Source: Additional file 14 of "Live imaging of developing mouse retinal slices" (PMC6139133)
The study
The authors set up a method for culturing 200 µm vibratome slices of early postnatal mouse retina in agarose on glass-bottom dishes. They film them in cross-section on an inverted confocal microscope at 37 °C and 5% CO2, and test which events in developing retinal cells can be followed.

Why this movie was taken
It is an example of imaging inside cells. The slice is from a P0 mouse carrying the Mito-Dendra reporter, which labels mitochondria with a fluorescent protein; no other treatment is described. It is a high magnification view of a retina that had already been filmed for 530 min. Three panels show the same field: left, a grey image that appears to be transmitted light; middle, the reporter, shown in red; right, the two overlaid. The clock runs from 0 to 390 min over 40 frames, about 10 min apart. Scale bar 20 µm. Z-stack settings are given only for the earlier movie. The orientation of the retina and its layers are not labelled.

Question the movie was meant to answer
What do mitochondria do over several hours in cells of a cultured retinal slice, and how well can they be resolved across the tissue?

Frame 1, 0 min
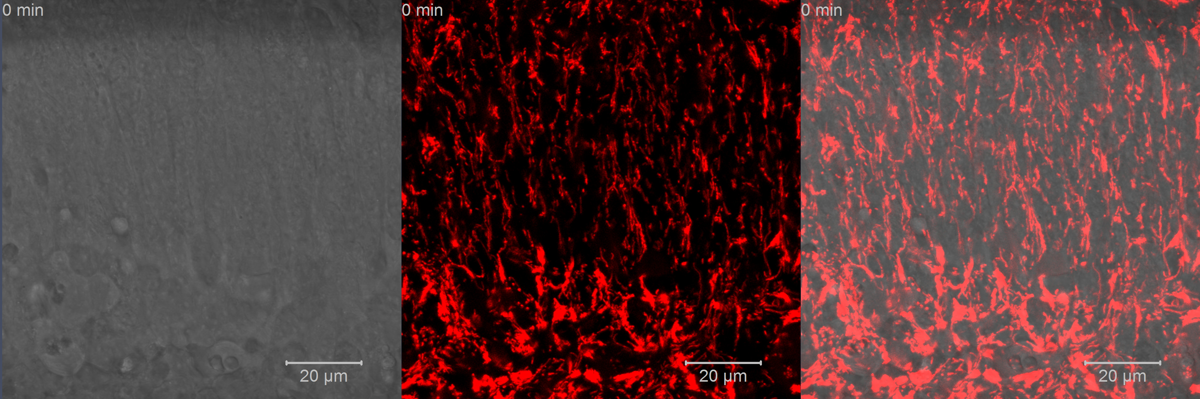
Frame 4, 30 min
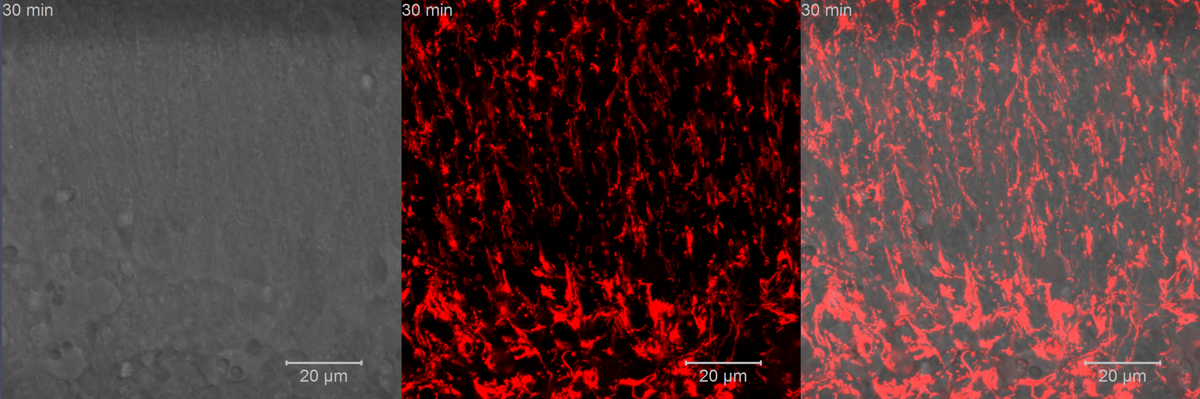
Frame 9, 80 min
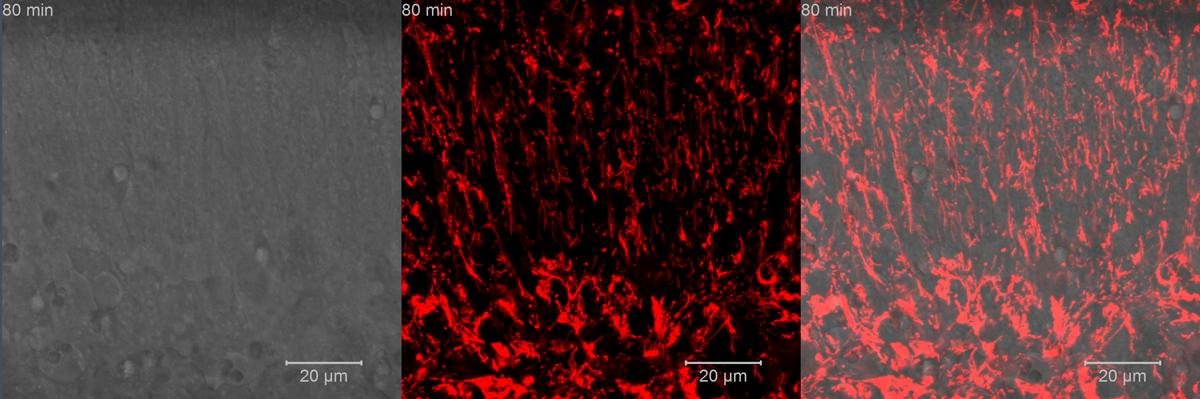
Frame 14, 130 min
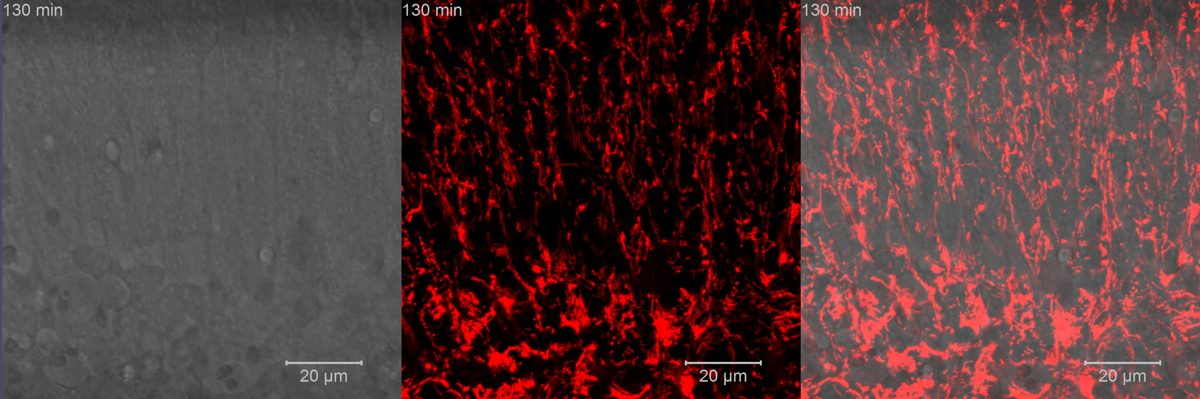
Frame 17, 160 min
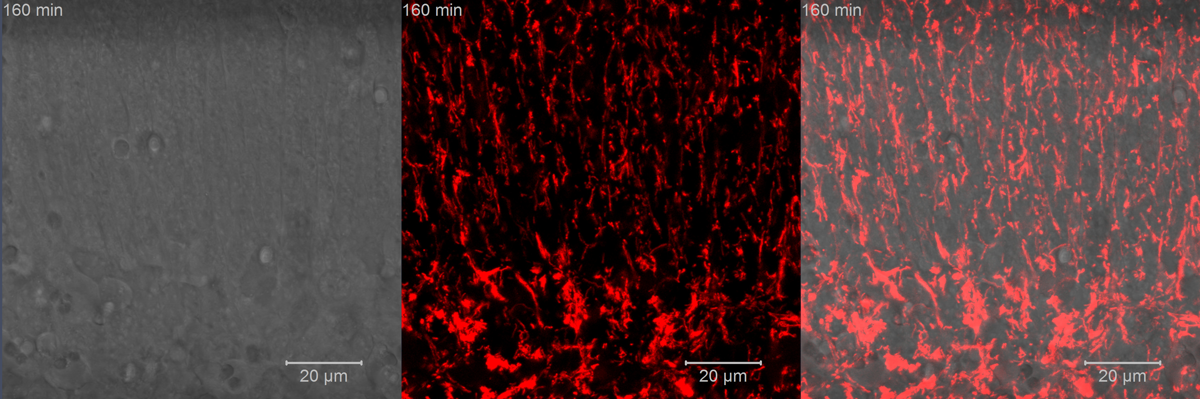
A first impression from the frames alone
Small rounded bodies travel persistently outward along the radial axis while neighbours stall or reverse. Seen: bodies about 4 µm wide cover roughly 20-30 µm outward over 2.5-3.5 h. One has a tapered tail on its inner side around 100-130 min. Others at similar depths stall or move the opposite way, so slice drift does not explain the motion. None carries an obvious dense mitochondrial mass. Established: radial glia and microglia can engulf and move dying-cell remnants in the retina. Inference: these may be corpses carried outward inside radial progenitor processes, a possible clearance route in newborn retina. Compact migrating cells or microglial cargo are also possible. Paths are joined across 10 min steps.

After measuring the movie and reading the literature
Small round bodies shuttle along newborn retina columns
In one cultured slice of newborn mouse retina, five of six followed round bodies about 4 µm wide moved 8 µm or more along the tissue columns, at least three of them turning back, so they do not travel steadily outward; what the bodies are is untested.

No label in this file can show whether these bodies are dead, or what holds them. The cause and the proposed clearance route are untested. What can be checked is motion, in one retina.

Of six bodies followed, five moved 8 µm or more along the radial axis of the neuroblastic layer and one stayed put. Three of the six turned back. The tailed body moved 26 µm outward in 200 min, stalled, and returned 11.5 µm by the end; a second tracker started from its first position agrees. The first reader's frame range ended before most of the return. Its neighbour probably covered 32 µm, but the tracker lost it after 11-12 µm. The dark body went 13 µm inward, then 24 µm outward; another went 15 µm inward and back. Automatic tracks run 5 outward to 3 inward here and 7 to 6 in the companion movie of the same retina. Movement is radial, without a fixed direction.

Drift alone fails, since neighbours go opposite ways. But mitochondrial texture in this layer creeps outward by 5-9 µm in the first 200 min, so up to a third of the tailed body's trip may be shared. Its return happens while the layer flow remains outward.

Appearance gives a clue for two of six. The tailed body tops a tapered process in frames 10-13 and later looks like a round inclusion in a small pale spindle-shaped cell; body C looks similar from frame 27. They turn from bright to dark at different times, so this is not one focus jump. An optical halo round a refractile sphere was not tested for. Three of six are mitochondria-poor, three are not.

Detected bodies rise from 0 to 10-13 in the companion movie, which suggests accumulation in culture. Against this, counts in the present movie do not rise, contrast changes in both, and the paper finds no increase in dead-cell stain at 16 h.

Dead-cell material inside another cell is the best guess for those two bodies, at about 50%. The moving cell's own condensed nucleus or vacuole, loose debris, and ordinary nuclear migration remain open. Observed speeds, 0.13-0.25 µm/min, are below the 0.33-0.37 µm/min of G2 nuclei, and two-way motion is ordinary in newborn mouse retina. No outward clearance route is needed.

The source passages read do not discuss the bodies. Zebrafish Müller glia are already known to wrap and move dying cells. What is left is a possible, unlabelled mouse example.

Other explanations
1. Own condensed nucleus or vacuole of a dying, stressed or compact migrating cell: about 25%. For: one smooth inclusion fills a small spindle-shaped cell; the paper reports blebbing by 48 h. Against: about 4 µm width, refractile look and active movement over 40 frames. Not excluded.

2. Unattached debris moved by neighbours or tissue flow: about 15%. For: 5-9 µm outward texture flow. Against: D and E go inward, K is still, A reverses while layer flow stays outward, weak step correlation.

3. Ordinary nuclear migration of healthy cells: about 10%. For: stop-start two-way radial motion is normal; G1 nuclei wander (Fig. 5); C, D, E exponents resemble undirected motion. Against: size and refractility; A at 0.13 and bursts of C and E at 0.24-0.25 µm/min are below the 0.33-0.37 µm/min of G2 nuclei.

4. Microglial host (a sub-case within the 50%, roughly a third of it). For: one body in the companion movie crosses about 38 µm in 50 min, by eye. Against: A is slow and straight, with a smooth radial tail. Not excluded.

5. Different bodies joined across 10 min steps: unlikely for A and C (second tracker); open for late B and for D and E.

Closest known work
Nearest, opened in passages: PMC10820749. Live larval zebrafish retina: Müller glia wrap labelled dying cells, move them to the glial cell body, pass them on, sometimes degrade them in the apical process. Same: dying-cell cargo moved by radial cells. Differs: fish, Müller glia, labelled. Left as new here: only an unlabelled, possible mouse P0 example with reversals and long persistence.

PMC8356022, opened in passages: newborn mouse retina explants, healthy rod nuclei move outward fast and inward slowly, some repeatedly. It shows that two-way radial motion is ordinary; what differs is the refractile body.

Abstract only, not opened: PMC2791877 and PMC7538155 (stochastic nuclear movement and crowding in zebrafish retina); PMC8085119 (mouse blastocyst cells clear dead neighbours).

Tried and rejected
Persistent outward transport as a rule: rejected; 3 of 6 bodies reverse and track counts are 5 to 3 and 7 to 6. Slice drift as the sole cause: rejected by still K and opposite neighbours. No shared flow at all: not supported; 5-9 µm outward texture flow exists, itself uncertain because mitochondria change between frames. Mislinking of A and C: not supported. 'None has mitochondria': holds for 3 of 6. Automatic tracking of B to the end failed. Automatic body counts in the main movie fluctuate from 6 to 0 with contrast and do not show accumulation there. Not run: optical-halo test of the pale rims. Not possible: identity labels, grey channel in movies 6 and 7.

